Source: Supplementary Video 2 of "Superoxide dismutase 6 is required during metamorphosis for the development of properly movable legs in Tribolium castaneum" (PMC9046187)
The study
The authors inject double-stranded RNA into Tribolium castaneum (GA-1 strain) to knock down TcSOD6, a predicted secreted antioxidant enzyme, around metamorphosis, and examine the animals afterwards. The negative control is dsRNA against TcVer (tryptophan oxygenase), a gene needed for normal eye pigmentation.

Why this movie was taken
It is the TcVer dsRNA control, to be compared with a matching film of a TcSOD6 dsRNA beetle. dsRNA (600 ng in 200 nL) was injected at the pharate pupal stage (called prepupa in the video title), 1 day before the pupal molt; such animals were examined at adult eclosion, 8 days after injection. One whole beetle, underside facing the camera, is filmed in a single panel by digital light microscopy. There is no fluorescent marker; colours are those of the beetle and the surface. No clock or scale bar is visible in the first and last frames; frame interval and scale are not stated.

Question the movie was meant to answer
How does an adult that received control dsRNA before pupation move its body and appendages?

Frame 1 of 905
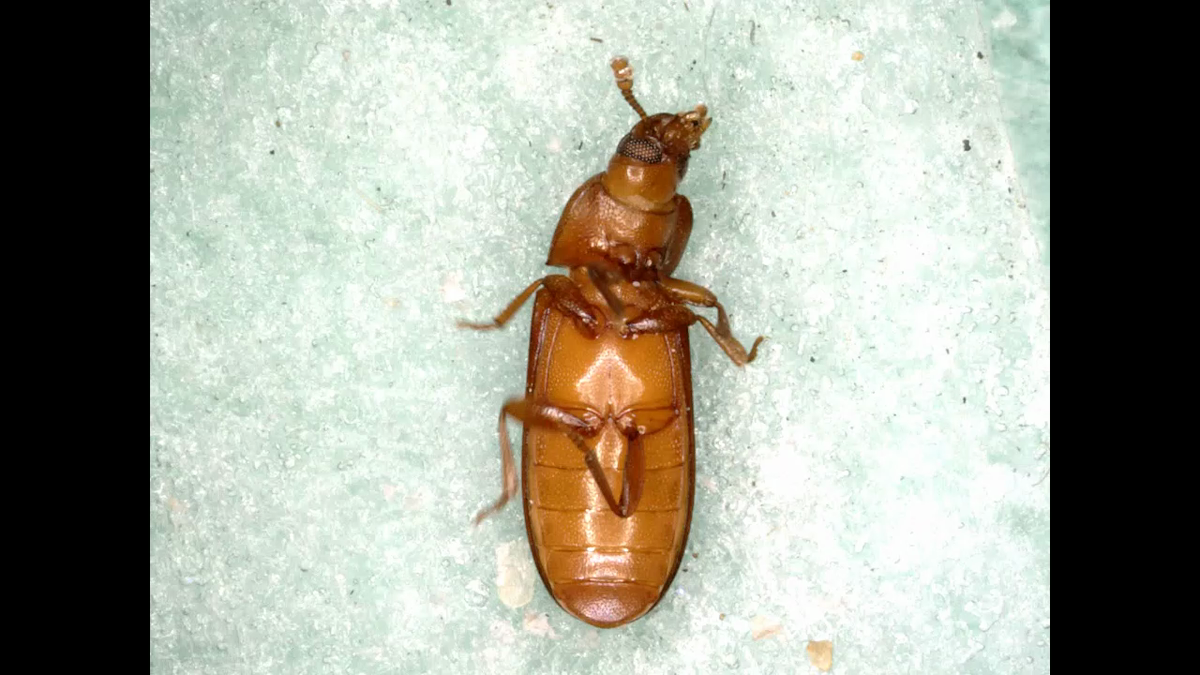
This is an adult red flour beetle lying on its back, so the film tests its neuromuscular system without normal footing. In insects, motor circuits in the thoracic ganglia drive antagonistic muscles that pull on the jointed cuticle, while sensory feedback from joints and feet shapes each movement; an overturned beetle normally searches with its legs for a grip to right itself. Larval neurons and muscles are extensively remodelled during metamorphosis, which is when the dsRNA acts. TcVer knockdown should block ommochrome eye pigment but spare movement, giving the baseline for judging loss of TcSOD6, which is predicted to clear superoxide outside cells.

This animal has completed its adult body plan: the cuticle is tanned, the elytra wrap the sides of the abdomen, and the visible antenna is extended with its club formed. The facets of the visible eye look pale within a dark lattice, which fits reduced pigment, although reflected light could also lighten them. The head is turned to one side, and the legs are held in different postures, with one hind leg reaching past the body and the other folded over the abdomen. Blur on some leg segments may mean they are moving or raised out of focus; one frame cannot establish coordination.

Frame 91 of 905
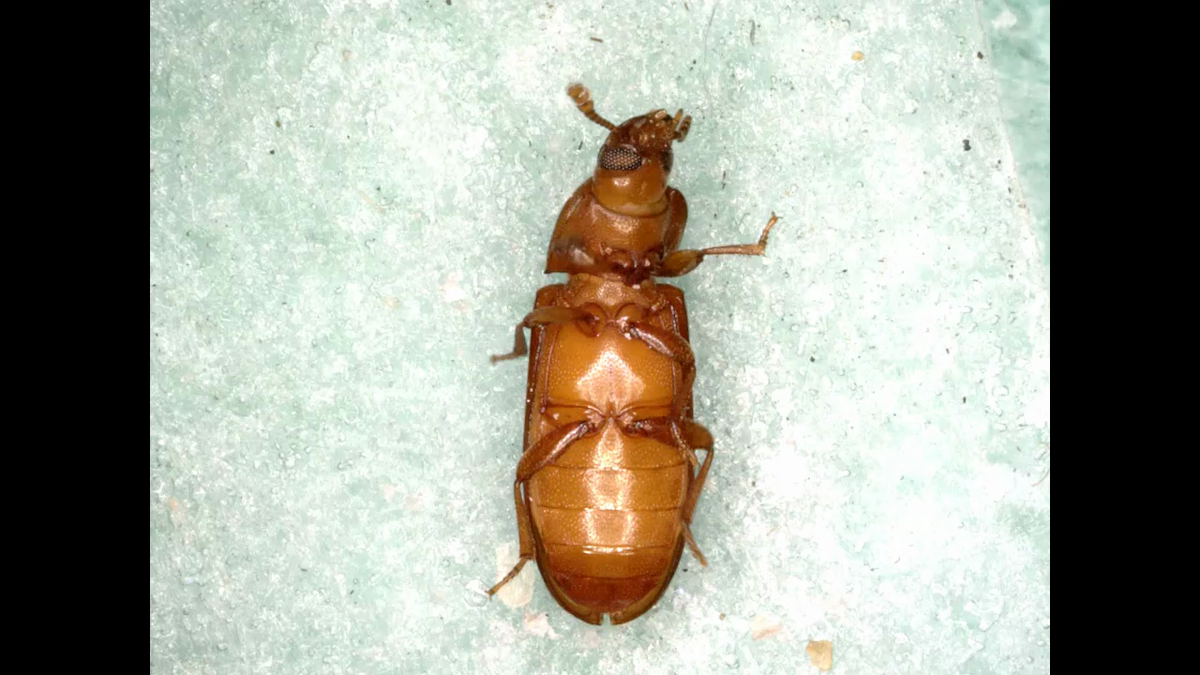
The control beetle is actively searching with all six legs, so its motor neurons, leg muscles and joints work after metamorphosis; the blurred segments noted earlier were probably moving. The legs step through different postures rather than twitching together, which suggests separate control of each leg. The right hind leg, reaching past the body at first, folds over the abdomen and reaches out again about five times, some cycles only 8 to 14 frames long. Its left partner starts folded and changes mainly at the knee, its tibia swinging while the femur stays near the midline. Only around frame 67 does that femur swing outward; the leg then folds once more before both hind legs end up at the sides of the body, probably by combined action of hip and knee muscles.

The trunk moves too. The head and prothorax come closer to the body axis, and late in the interval the abdominal tip darkens and the elytral tips show beyond it, so the abdomen has probably flexed or drawn in, or the body has tilted. These movements fit a righting attempt, but the beetle finds no effective grip and stays on its back.

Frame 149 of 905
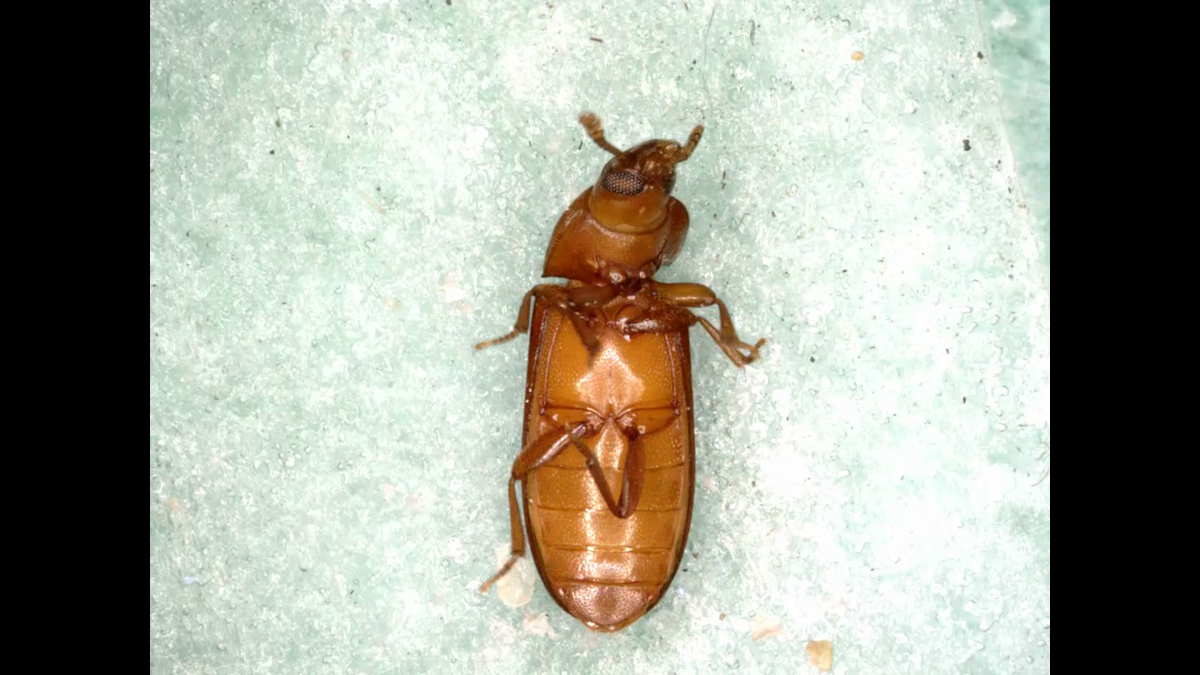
The control beetle keeps trying to find a grip, and its left hind leg now repeats a full movement: it folds over the abdomen, reaches out past the body, folds, reaches out again, and ends folded with the tibia doubled back along the femur. The folds begin about 16 to 18 frames apart. Hip and knee muscles are therefore reversing the limb repeatedly through a wide range, probably driven by thoracic motor circuits and adjusted by joint feedback. The right hind leg stays outside the body at first, reaching wide both when its partner is folded and when it is out. It then folds beside its partner over the abdomen twice late on, so the two sides are not locked together.

The abdominal tip comes back into view early and stays there, covering the elytral tips, so its earlier disappearance was reversible, whether by flexion or tilt. Late on, the head and prothorax move back toward the middle thorax, probably by bending at the joint behind the prothorax. The right foreleg swings rearward over the thorax, and the second antenna extends. The beetle still does not right itself.

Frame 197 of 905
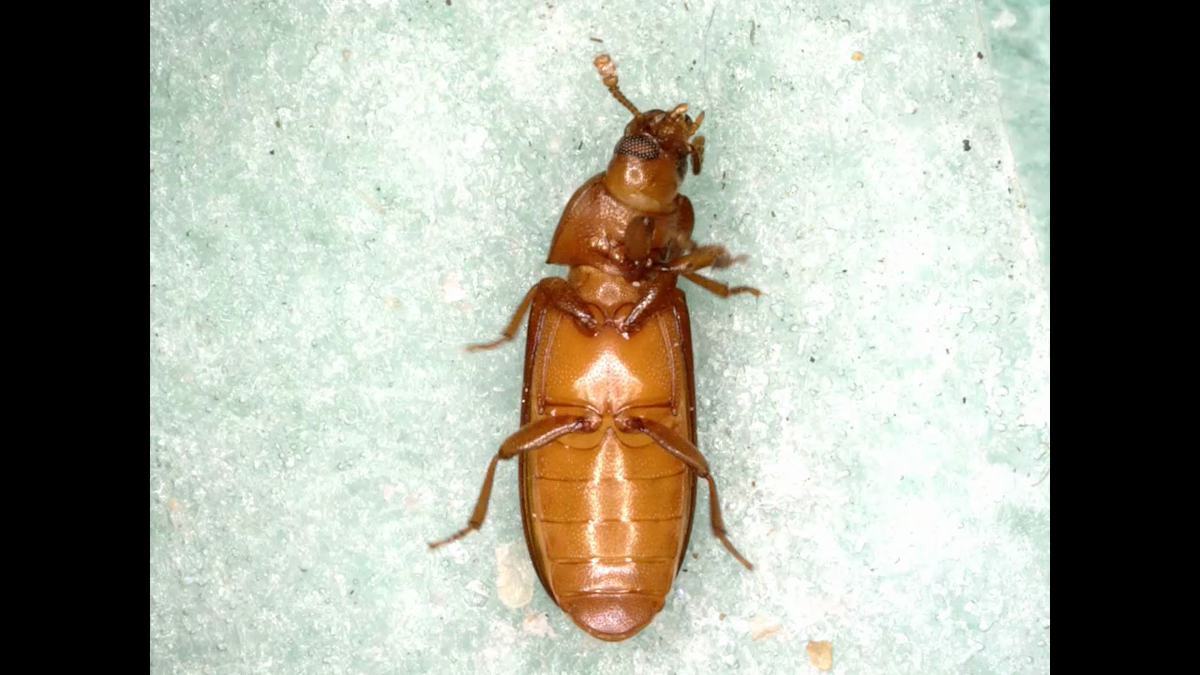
The control beetle goes on searching without getting a grip, and its legs now show how flexibly the thoracic motor circuits drive them. The left hind leg unfolds past the body, folds in again and unfolds once more. The right hind leg folds inward early while its partner is also folded, spreads wide, then folds again just as its partner opens, and both finish extended. Left and right therefore match at one moment and oppose each other at another, so their coupling is loose or changing. The right foreleg repeatedly reverses between reaching forward under the prothorax and sweeping back over the middle thorax. The left middle leg changes direction too, ending with its femur angled forward.

Late on, the head and prothorax move forward and expose more of the middle thorax. The abdominal tip, shaded mid-interval, returns fully to view. The trunk has probably straightened or arched to help the legs reach the ground, though body tilt could contribute. The beetle remains on its back.

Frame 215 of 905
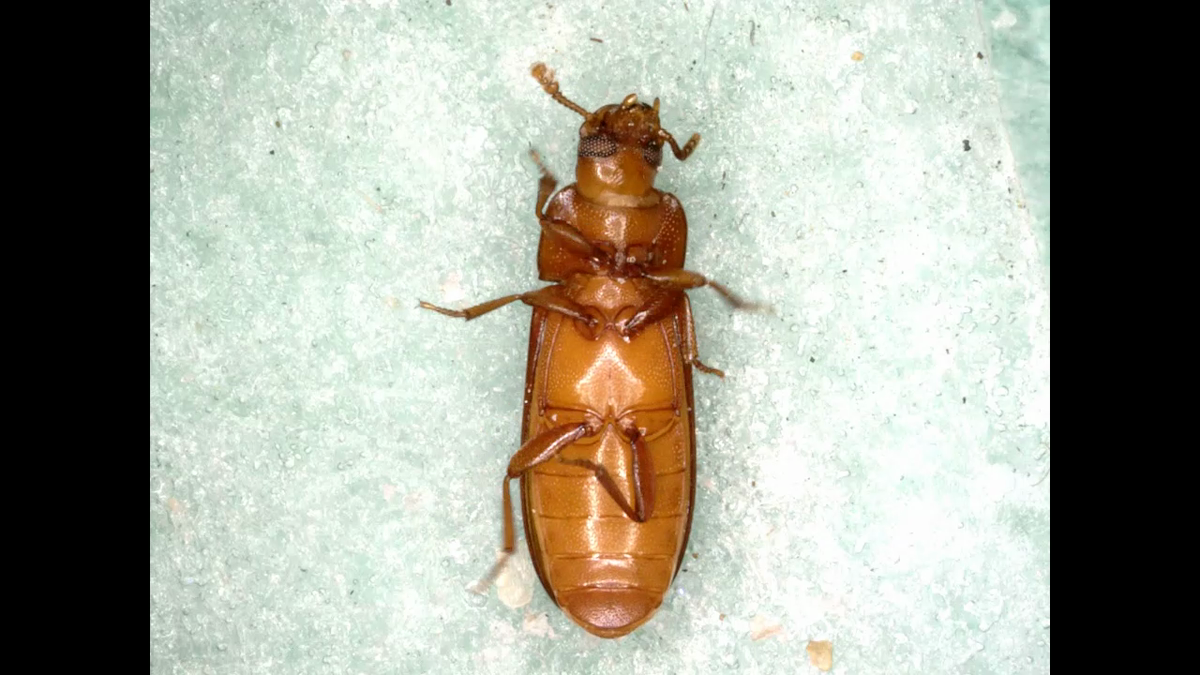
The control beetle straightens its front end, probably because muscles at the joint behind the prothorax now pull asymmetrically to undo the sideways bend. The head and prothorax swing from the animal's left toward the body axis, mostly in mid-interval, while the abdomen barely shifts, so this is bending rather than whole-body rotation. The turn brings the second eye into view, also with pale facets in a dark lattice. Seeing this in both eyes and at a new head angle favours pigment loss over reflection.

The left hind leg folds over the abdomen early and its femur stays there, though the tibia still swings at the knee. Its right partner remains outside, swinging forward and then sweeping back. The left foreleg reaches forward, sweeps out and back, and repeats, while the right foreleg lifts over the prothorax and ends reaching past its edge. The right middle leg unfolds, reaches out, swings back briefly and reaches out again as the left one keeps reversing. Thoracic circuits can therefore probably hold one hip while the other legs cycle. The beetle remains on its back.

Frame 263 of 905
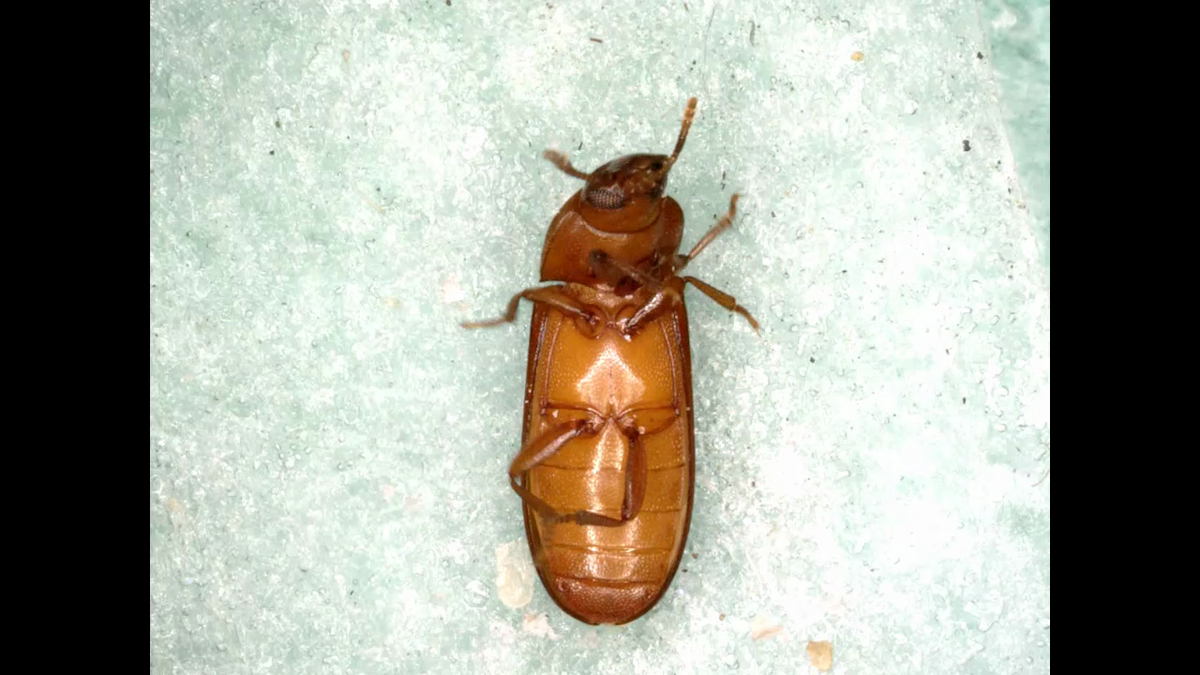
The control beetle is still searching for a grip, and its hind-leg coordination keeps changing. The left hind leg ends its pause by unfolding past the body. When it is out, its right partner, held outside until then, folds over the abdomen. They then exchange positions, as in alternation, but finish with both tibiae folded inward. Left and right thoracic circuits can therefore probably shift between opposite and matching movements. The right middle leg folds back briefly early and again late, reaching out after each fold, while both forelegs keep reversing.

The trunk's main change is late and fast: after staying extended for most of the interval, the head tilts and turns toward the animal's left, its throat largely disappears from view, and both antennae change position. Neck muscles probably pitch the head or draw it into the prothorax; the shaded prothorax suggests that it tilts too. This could help shift weight or brace the body, but the beetle remains overturned.

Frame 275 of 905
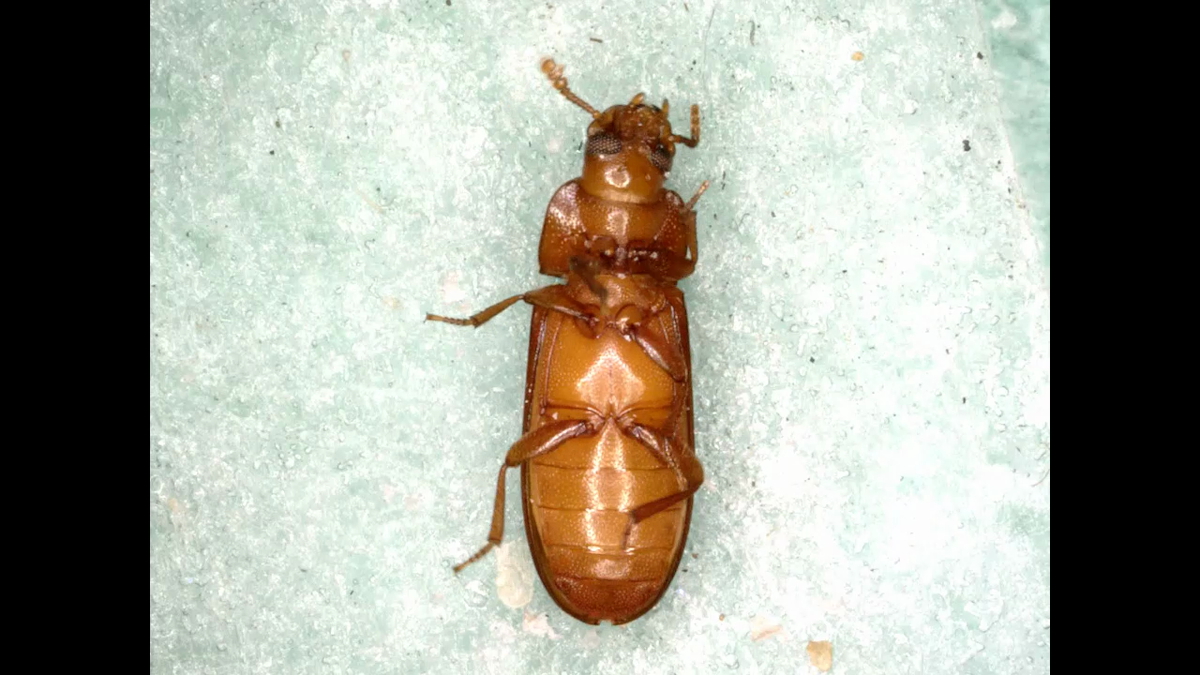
The control beetle quickly reverses the head tilt, and two pairs of legs now show opposite movements. The head stays tilted and turned at first, then in mid-interval swings back toward the midline and extends, so the throat, mouthparts and both eyes come into view. The prothorax squares up with it while the abdomen barely shifts, so this is probably neck and prothoracic muscle action rather than body roll; the earlier tilt was a brief posture.

The left foreleg sweeps out and back as the right reaches forward toward the throat; then the left returns forward as the right sweeps rearward. The right middle leg folds while its partner is out, then reaches out and holds as the left swings back. This resembles the left-right alternation of walking insects, but one exchange cannot establish a rhythm. The hind legs differ: the right unfolds mainly at the knee, then the left femur swings outward with its tibia still folded inward. The beetle remains overturned.

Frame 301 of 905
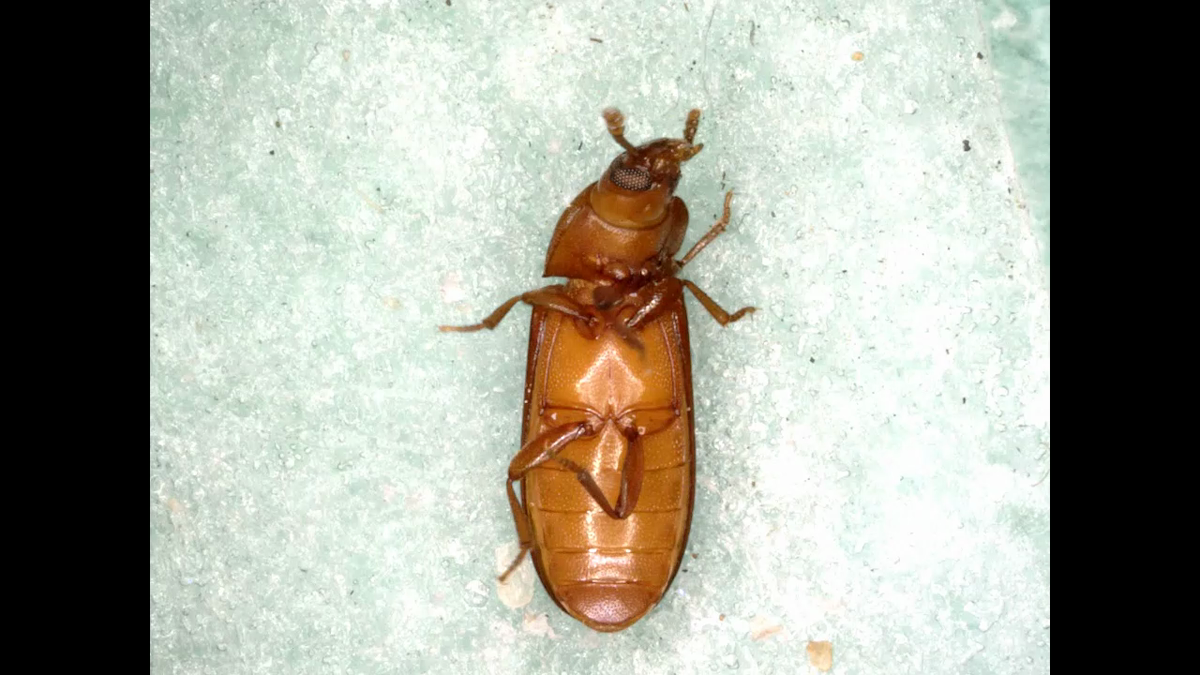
The control beetle bends its front end again, and its forelegs repeat the opposed movement seen earlier through two full cycles, so left-right alternation is now better supported. The head and prothorax swing toward the animal's left early, then hold. The left eye disappears and the prothorax looks tilted, so bending at the joint behind it probably includes some twist, while the hind body stays put.

The left foreleg goes from forward to swept back and forward again twice, about 12 frames per cycle, and the right foreleg lifts over the prothorax each time the left is back. The middle legs are less regular: the left folds back more than once, the right folds once between, and both finish out, so their coupling is not fixed.

The left hind leg reaches out, sweeps back, then folds over the abdomen and stays there. Late on, its partner sweeps rearward against the body as the abdominal tip brightens and covers the elytral tips. The abdomen has probably extended or arched, perhaps to help a push, but the beetle remains overturned.

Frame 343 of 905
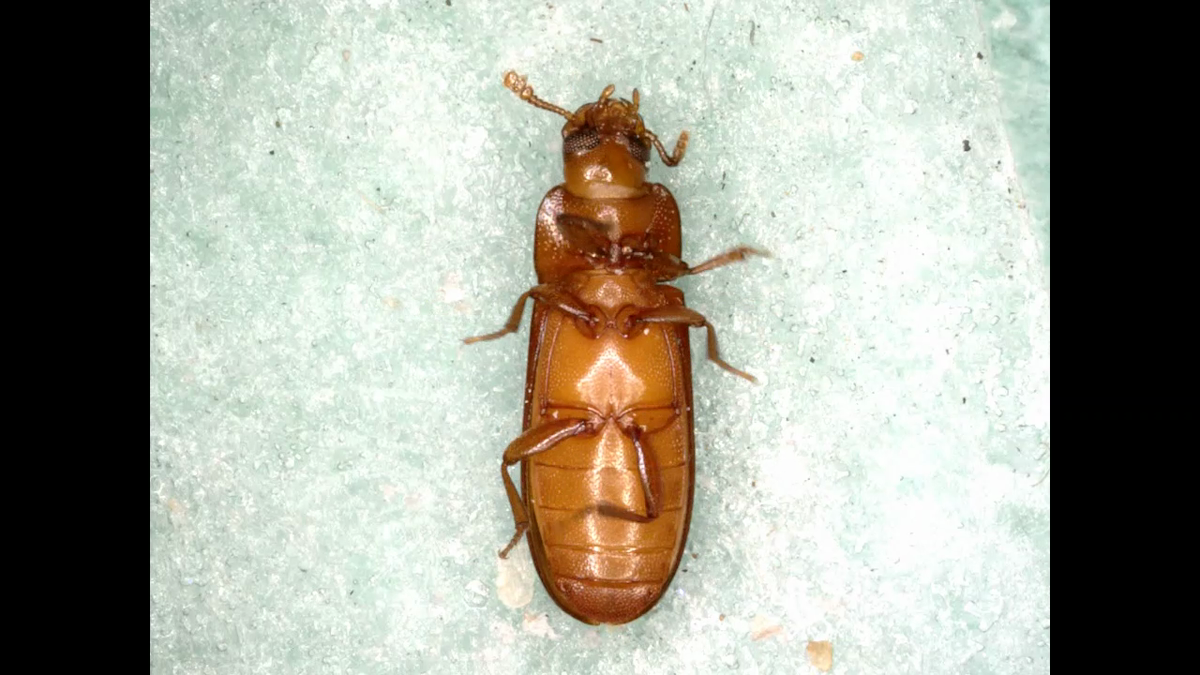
The control beetle's forelegs now alternate over several reversals about 12 to 14 frames apart, the best support so far for left-right antiphase control. The left foreleg reaches forward while the right is swept back over the middle thorax. Then the left swings out and back as the right lifts over the prothorax, and they trade places repeatedly. In isolated locust ganglia the left-right link is flexible, and the prothoracic one favours in-phase bursts (PMC5225121), so input from other segments or sensory feedback probably helps produce the alternation here. Late on, both forelegs lie over the prothorax together before the left extends outward, so the coupling can break.

The left hind and middle legs move in order: twice, as the hind leg unfolds, the middle leg folds back over the thorax, then reaches out again. The two hind legs reach out together and fold together, repeat this, and finally the left stays folded as the right extends.

The head briefly extends without losing the leftward bend, tucks again, then swings fully into line late on with the prothorax, bringing both eyes into view. The prothorax levels, supporting the earlier idea of twist, and the abdominal tip darkens, perhaps by flexing or tilting. The beetle remains overturned.

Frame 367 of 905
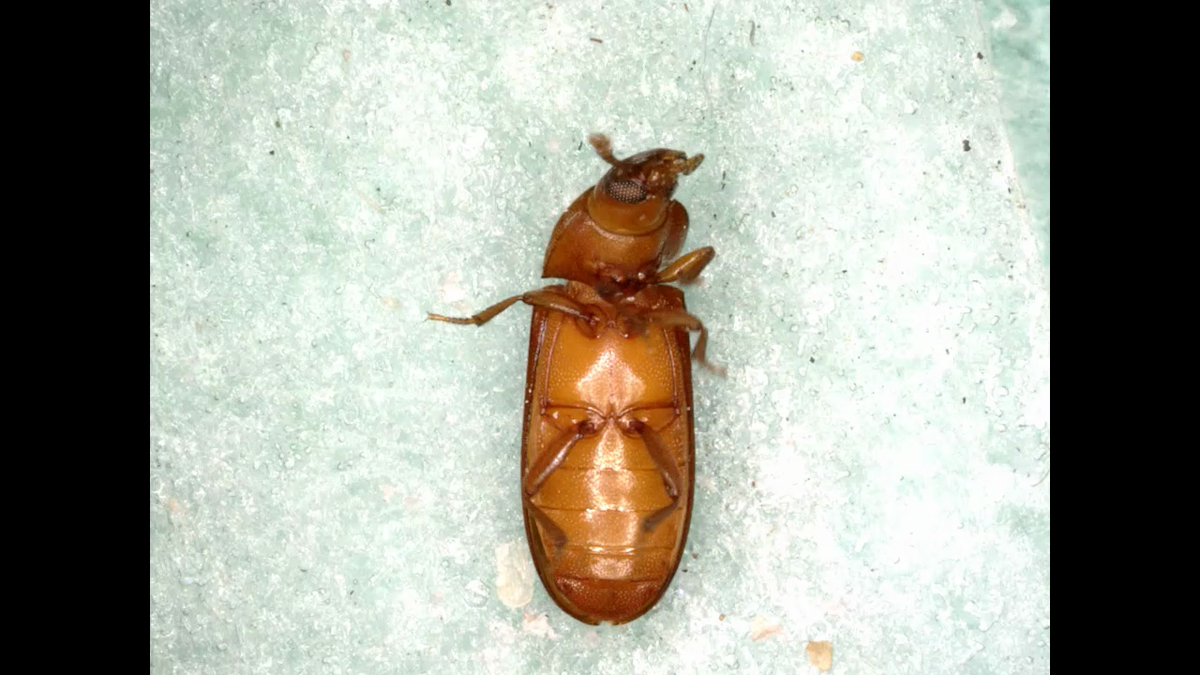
The control beetle undoes its brief straightening and bends its front end to the left again, so this is a repeated movement. The head begins to turn early and the prothorax follows, both moving progressively further. The prothorax's right rear corner pulls away from the elytra and the left eye goes out of view, which fits bending plus twist at the joint behind the prothorax, probably from uneven muscle pull. The abdomen stays in place with its tip still dark, so the whole body is not rolling.

On the right side, the middle leg folds over the thorax twice, each time as the foreleg reaches toward the head, and extends outward between folds. This hints at coupling between neighbouring segments as well as across the midline. The hind legs instead act largely as a pair: both spread wide, then the right folds first and the left follows. The beetle remains overturned, with no visible sign of paralysis.

